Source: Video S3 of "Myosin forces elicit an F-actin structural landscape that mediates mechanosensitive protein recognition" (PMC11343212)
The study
The authors ask whether forces made by myosin motors change the structure of actin filaments (F-actin), and whether an actin-binding adhesion protein, α-catenin, responds to this. They use purified proteins on holey carbon cryo-EM grids, as well as cells and simulations.

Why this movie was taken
It checks the "dual motor" assay by light microscopy before grids are frozen. No cells are present. Myosin-5 (barbed-end directed) and myosin-6 (pointed-end directed) are both anchored to the grid, and filaments of chicken skeletal muscle actin lie on top. Cyan/blue is rhodamine-actin epifluorescence; grey is a brightfield image of the carbon film, whose regularly spaced round spots are its holes. Left panel: without ATP. Middle and right panels: with ATP, which the motors need to work. The printed clock runs from 0 to 136 s; exposures were taken every 2 or 3 s. The scale bar's length is not stated. A white arrowhead in the right panel was added by the authors.

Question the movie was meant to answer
How do actin filaments on the grid behave over time with both motors present, without and with ATP?

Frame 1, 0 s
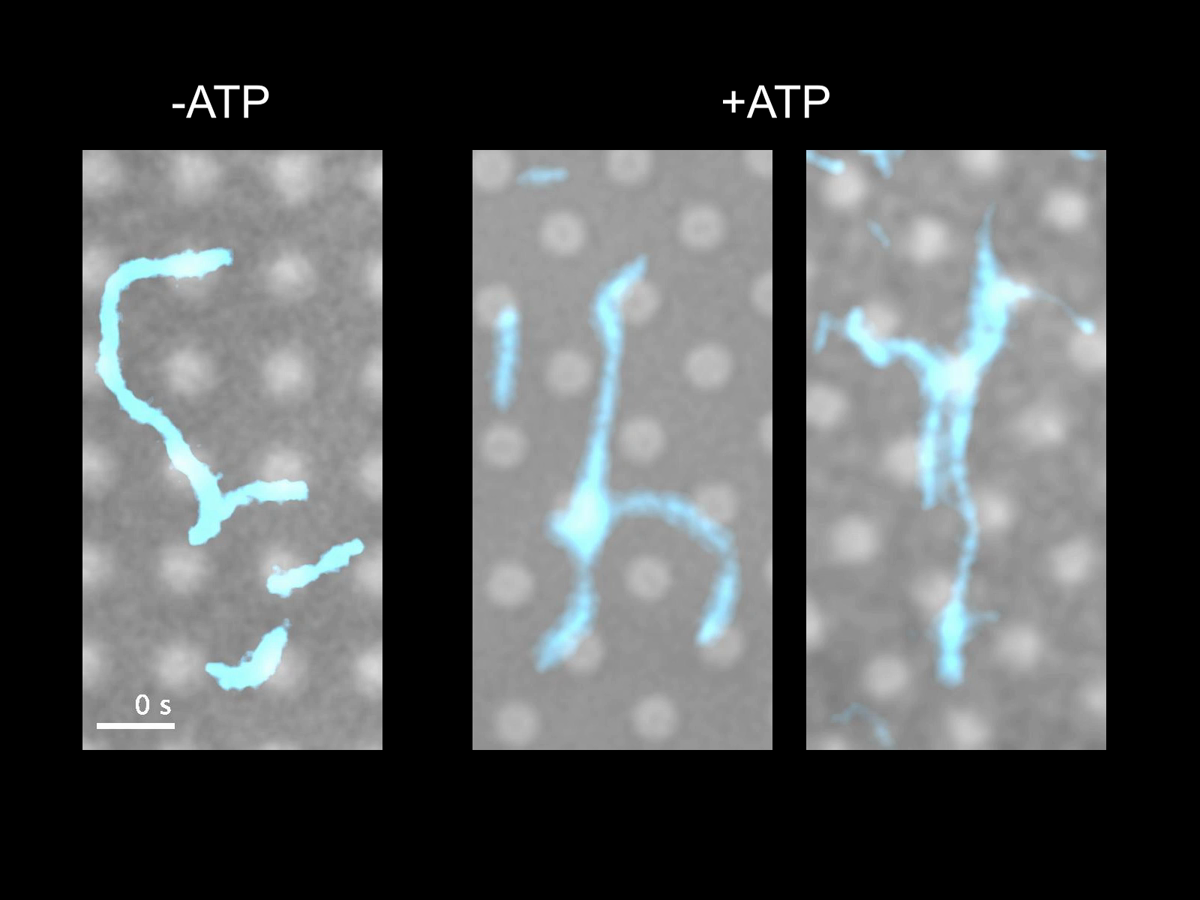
Two opposed motors share the same actin tracks here. Actin filaments are polar, and ATP hydrolysis drives myosin-5 toward the barbed end and myosin-6 toward the pointed end. Because both are anchored to the carbon, the filament has to move instead: myosin-5 would propel it pointed end first, myosin-6 barbed end first. On one filament they should fight a tug-of-war, stretching the segment between them or compressing and buckling it, depending on which motor sits nearer which end. Without ATP, myosin heads are known to lock onto actin in rigor, so the left panel tests whether filaments stay put when the motors bind but cannot cycle.

At 0 s, actin is bound in all three fields as bent strands spanning film and holes. Their uneven thickness, and the parallel strands that separate below a bright junction in the right panel, suggest that many are bundles rather than single filaments. No branching protein is listed, so the forks are probably places where filaments overlap or bundles splay, perhaps crosslinked by motors. The curves cannot yet be read as motor-driven bending, since the ATP-free actin is curved too. One frame shows arrangement, not force; sliding, buckling or breakage with ATP would reveal motor activity.

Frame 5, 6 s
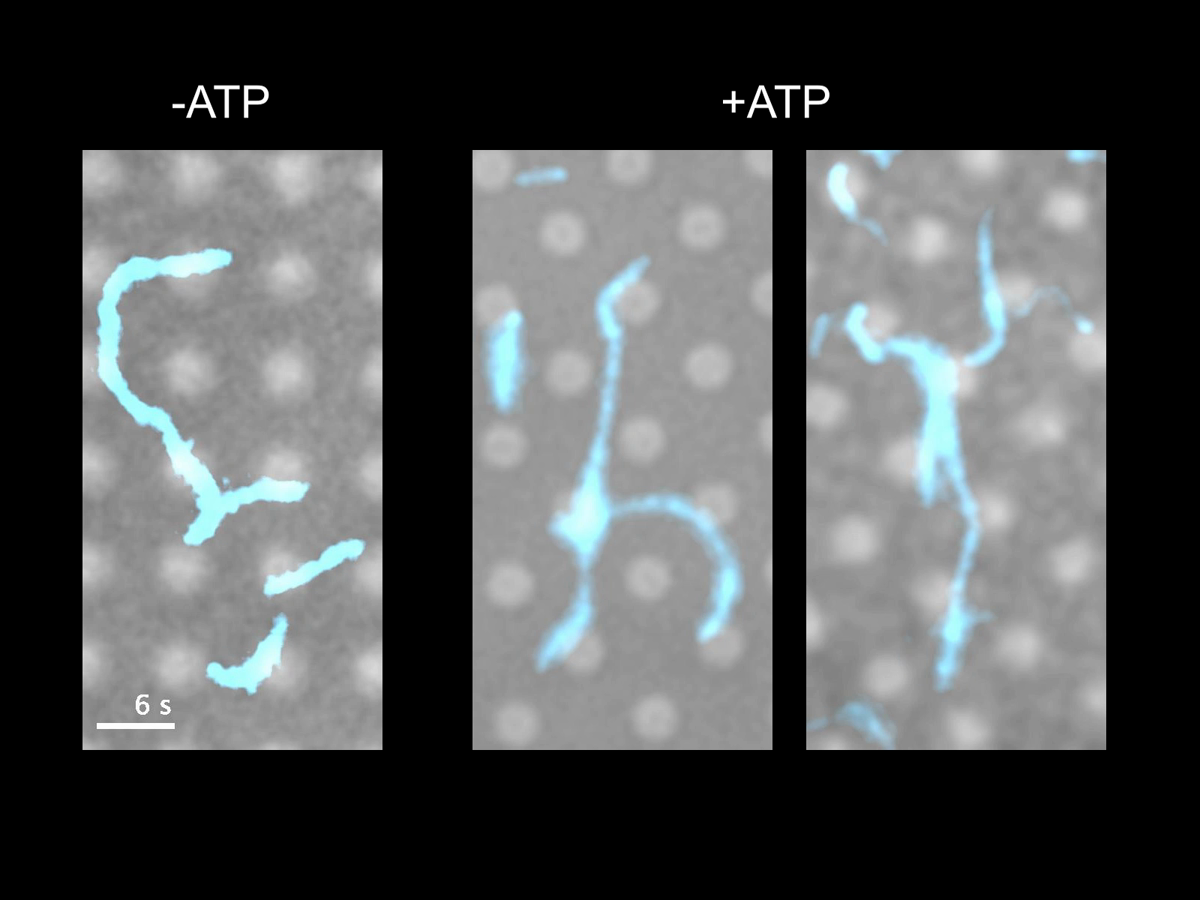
With ATP, the actin in the right panel is being rearranged, as expected if cycling motors pull on it. The upper right arm begins to split by 2 s, is smeared at 4 s as if moving during the exposure, and by 6 s has separated from the central junction, ending in a curved hook. In the same last step, the parallel strands below close together. Probably the arm had been holding one strand aside, and when the link failed, that strand swung onto its neighbour. The link could be a ruptured filament or overlapping filaments pulled apart; light-induced damage to rhodamine-actin is also possible.

The lower tip swings aside at 2 s and returns, so it is loosely anchored and thermal motion may contribute. Near the upper left edge, another strand moves into view.

The middle network largely holds its shape, perhaps because its opposing forces balance or few motors engage. The ATP-free strands stay put apart from flickering edges, consistent with rigor attachment.

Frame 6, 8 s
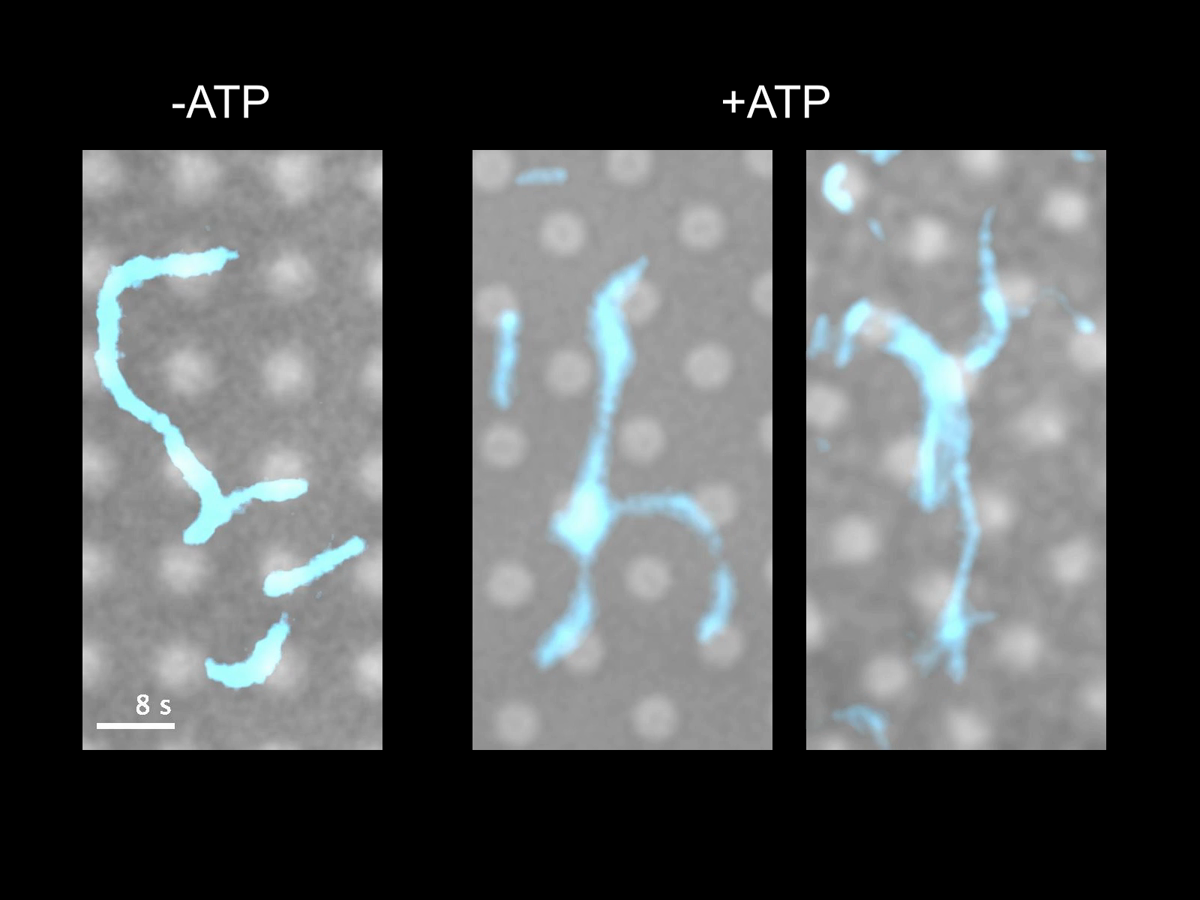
With ATP, the left arm of the right-hand network changes course over a hole, so motors or released attachments are now acting on both sides of the junction. It goes from a kinked path to a smooth arch across the hole and its end turns down, as if its filaments were released on one side and pulled on another. The right arm's hook moves closer to the junction, but a thin gap remains between them. The foot of the network frays, suggesting weakly held filaments splaying from a bundle. Near the upper left corner, a strand curls into a C over a hole and draws back from a small speck that was already lying there at 0 s, so it has curled rather than shed a piece.

The middle network's main path is unchanged. Its upper stem broadens, probably because it moves sideways during the exposure, and its side arm looks dimmer partway along the bend. That field is soft-focused so far, and one dim exposure is not enough to call thinning or breakage.

ATP-free actin keeps its shape, which argues against illumination alone driving these changes.

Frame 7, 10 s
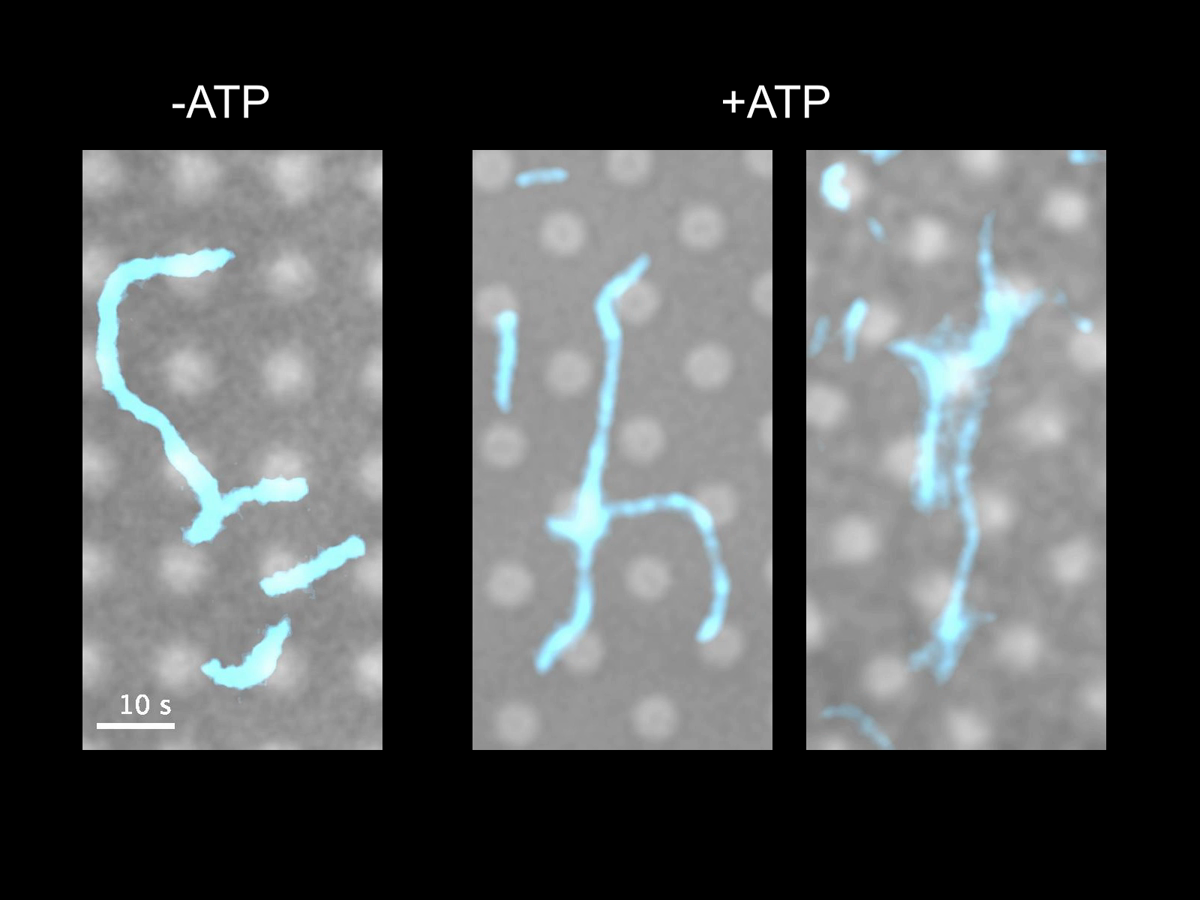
The left arm of the right-hand network gives way, consistent with ATP-driven motors having put it under tension. Its arch at 8 s is now a gap beside and over a hole. A short outer piece stays almost in place, so it is probably held by its own motors, while the inner stump ends in a point near the junction. On the opposite side the right arm looks thicker and a faint haze spans the space to the junction, most simply because that arm was moving during the exposure as the load on it changed; a firm new connection cannot be claimed from this. Below, the parallel strands part again. Rupture with recoil within 2 s fits best, but motors sliding overlapping filaments apart, or photodamage to a strained bundle, could look similar.

The middle network is slender with a continuous side arm, and isolated filaments there sharpen in the same step, so the change is in focus and not in the actin. ATP-free actin again holds its shape.

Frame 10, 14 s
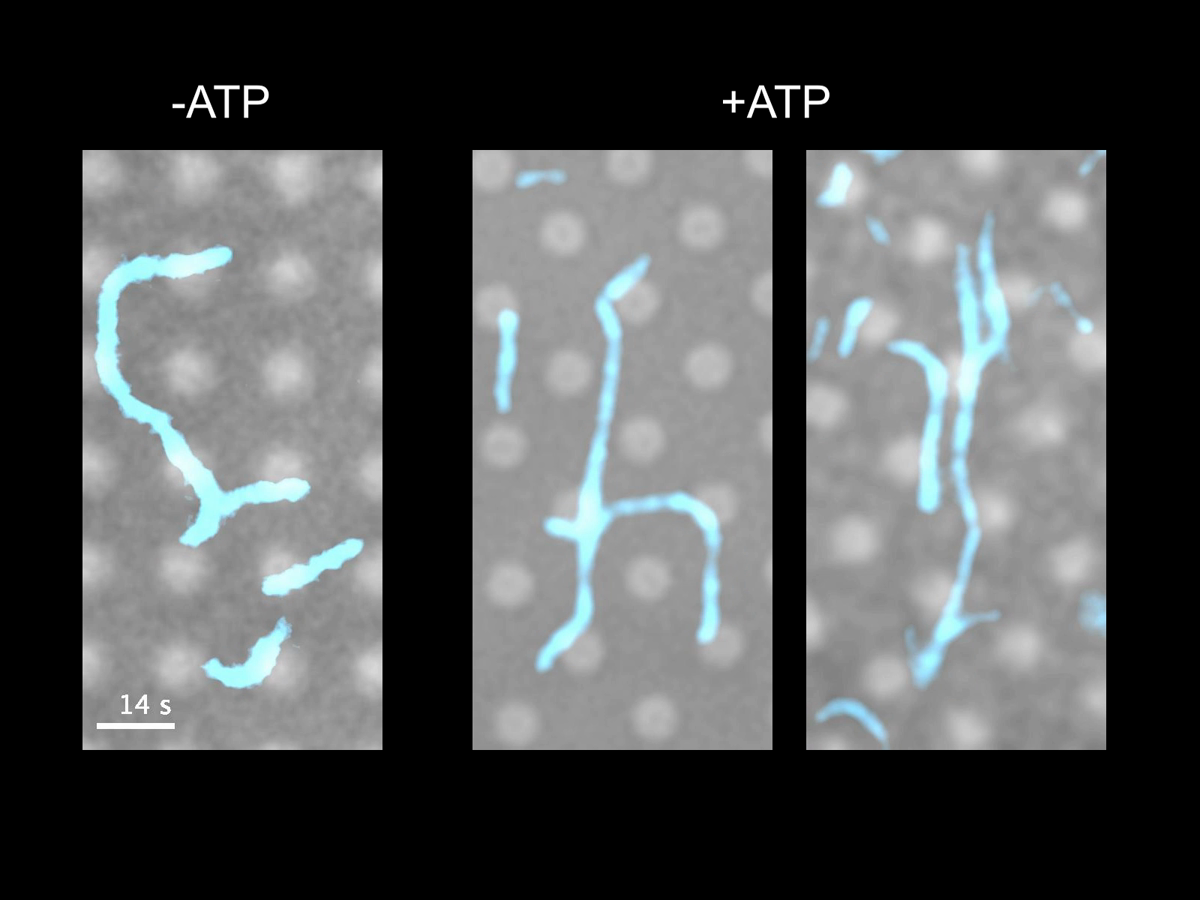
With ATP, the right-hand network splits into two independently held pieces. The left bundle keeps its hooked shape beside the hole, and at 12 s the space between it and the right arm's hook is empty of actin, so motors along it probably hold it in a near-balanced grip. The right strand stays mobile: at 12 s it is sharply kinked toward the left bundle, and by 14 s its upper half has swung upright and the kink has largely opened. Above it, the thick arm splays into two prongs meeting in a Y, as if motors pulled different filaments of one bundle apart. Compression followed by release could explain the kink, but so could a local attachment acting as a pivot.

The frayed foot gathers into one tip, then bends aside. In the middle network, only the side arm changes: its bend sharpens toward a square corner and its free end straightens, suggesting looser anchorage there.

ATP-free actin still holds its shape.

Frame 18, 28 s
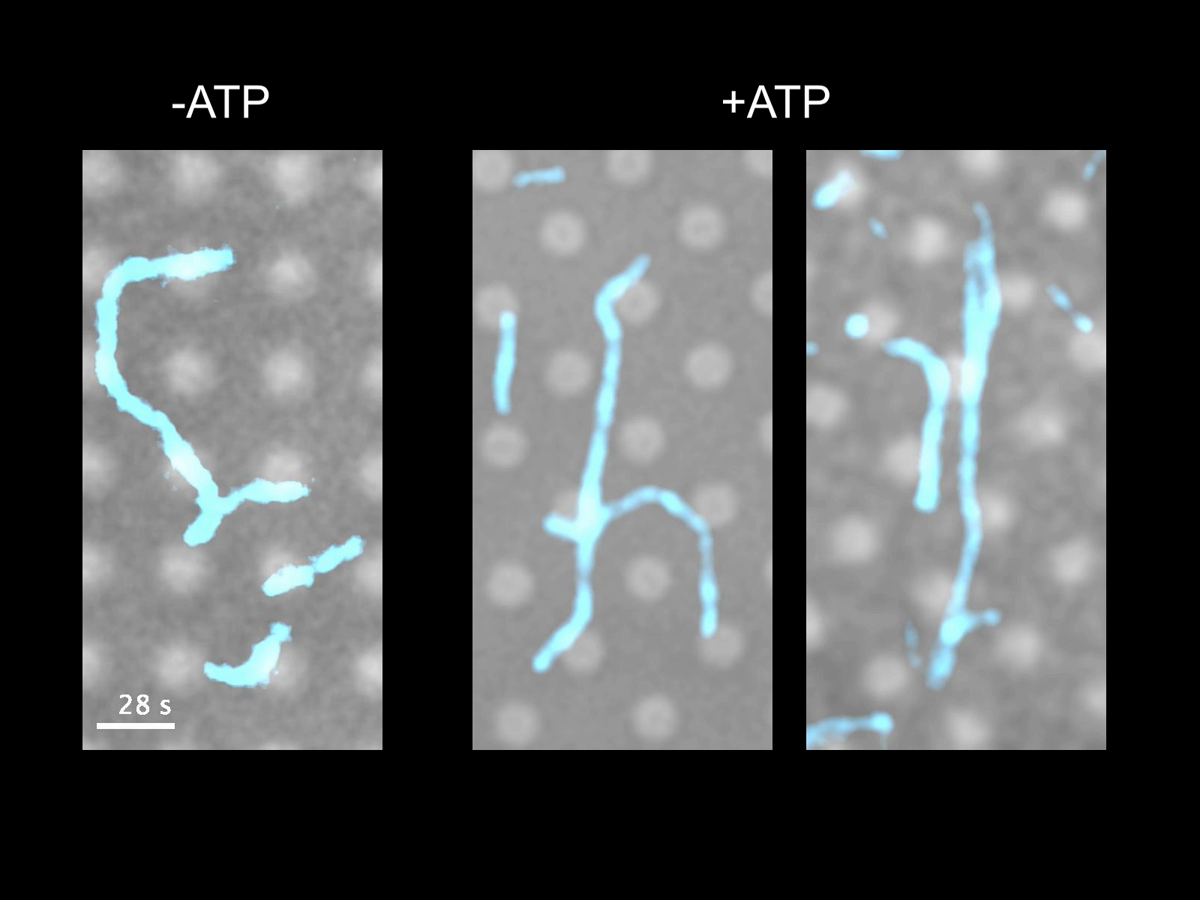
With ATP, the right-hand bundle's splayed prongs are drawn back together, so the splaying is reversible. They are still apart at 16 s but lie side by side as one thick shaft by 20 s, and the strand below becomes straighter. The top stays frayed, with a faint slit at times, so the filaments are close but need not be fused. Motors drawing filaments into line probably did this, though release of one prong followed by lateral sticking would look similar. The hooked bundle and its neighbour blur together over the hole at 16 s while the neighbour is moving, and are distinct again at 18 s. The foot keeps swinging and fraying, so its hold is weak and thermal motion may contribute. To the left of the bundle, a short rod becomes a compact spot, perhaps by curling up or tilting on end, while the arched filament at the bottom shifts and straightens.

In the middle network, the side arm changes from a square corner to a bowed arch between 16 and 20 s and stays that way, suggesting that an attachment at the corner let go and new ones formed.

ATP-free actin keeps its layout.

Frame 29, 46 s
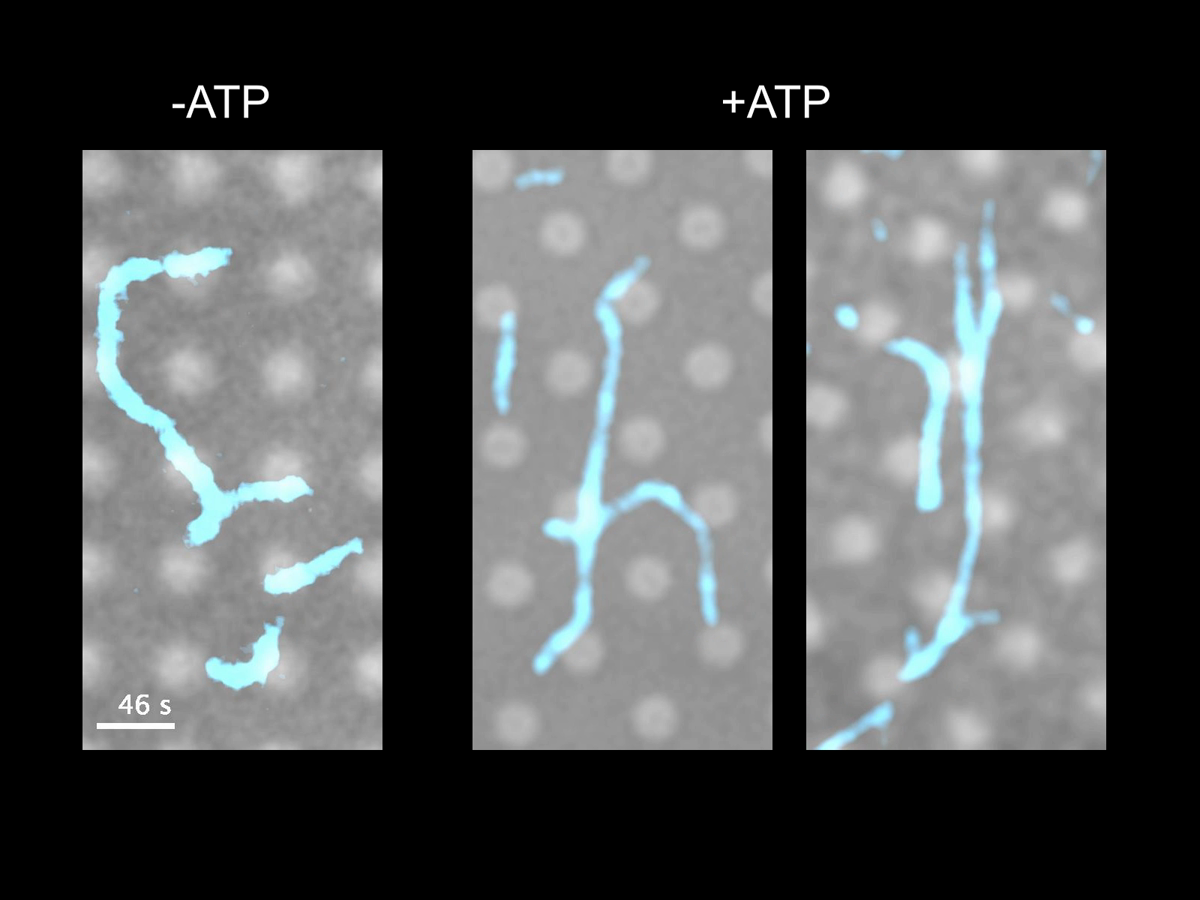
With ATP, the right-hand bundle splays open again at its top, so its earlier zipping was not a stable endpoint. The shaft stays closed until about 40 s, then parts into two prongs by 42 s, which are wider apart at 46 s and still joined below. Motors pulling component filaments along different paths probably peel them apart, though a failed lateral contact with thermal spreading would look similar.

The foot forks toward a faint neighbouring strand at 34 s, hangs straight again, then swings outward by 42 s and stays there. In the same step the filament below it tilts into line with it. An unseen thin link or a shared local pull may couple them; flow is less likely, because the hooked left bundle does not move. Near the upper left corner, a short rod vanishes by 30 s, probably because it detached.

The middle network barely changes beyond a slightly sharper bend in its side arm, suggesting near-balanced forces or few active motors. ATP-free actin keeps its layout.

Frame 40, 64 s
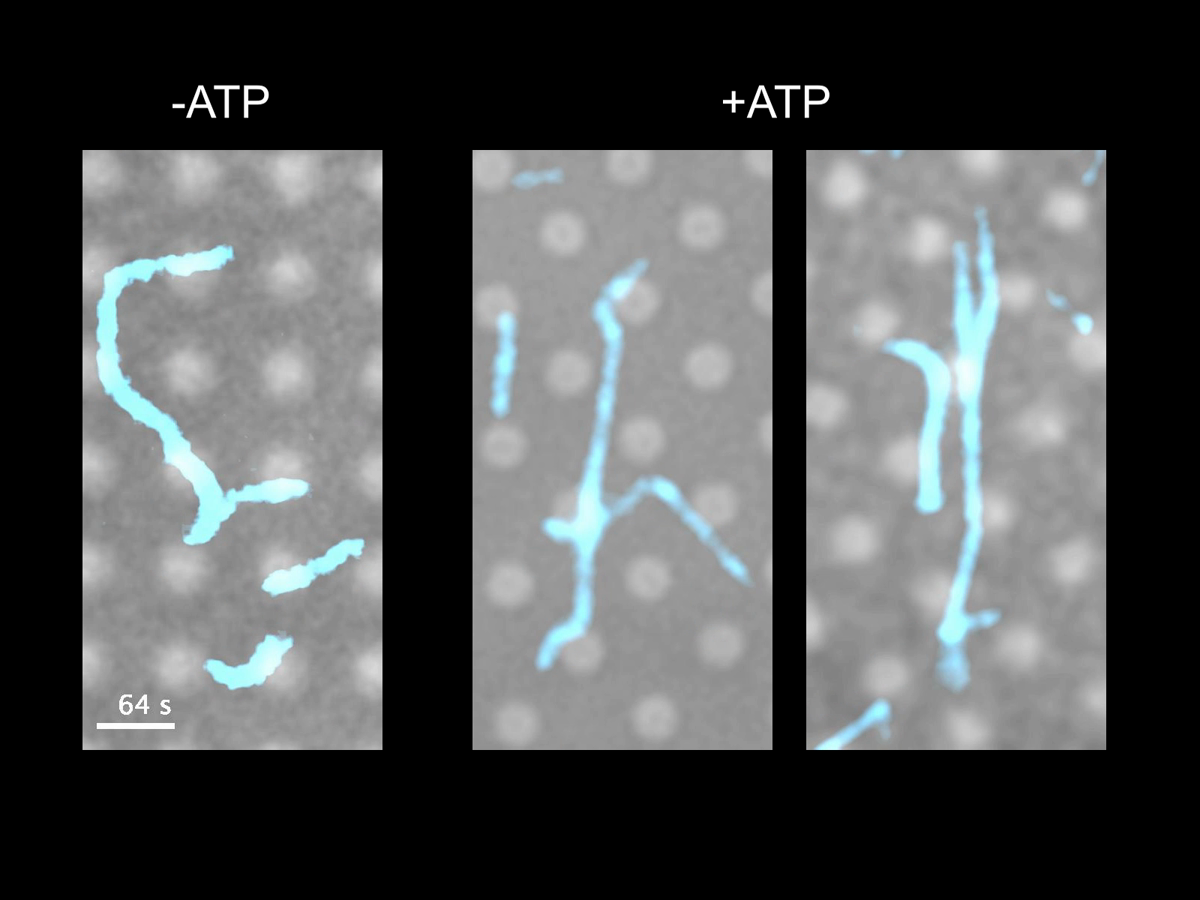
With ATP, the middle network's side arm suddenly lets go of its bend. It stays curved downward through 54 s, but by 56 s its outer part has swung outward and straightened, leaving one kink at the crown, and it holds this shape to 64 s. A step within 2 s after long stillness suggests that attachments were holding the bend under strain; when one failed, the bundle's stiffness straightened it and motors probably caught it again. Motors pulling the tip outward could do the same. The upper stem broadens for the single exposure at 54 s, so another part of the network may have jolted sideways just before. From about 58 s the foot of this network also begins to kink.

The right-hand bundle keeps its two prongs, but its foot curls at 52 s, straightens, then swings inward with a blurred tip by 62 s, so that end is still weakly held. The filament below does not swing back with it, which weakens my 46 s idea that the two are coupled. The compact spot beside the hooked bundle is gone by 50 s, probably detached. ATP-free actin keeps its layout.

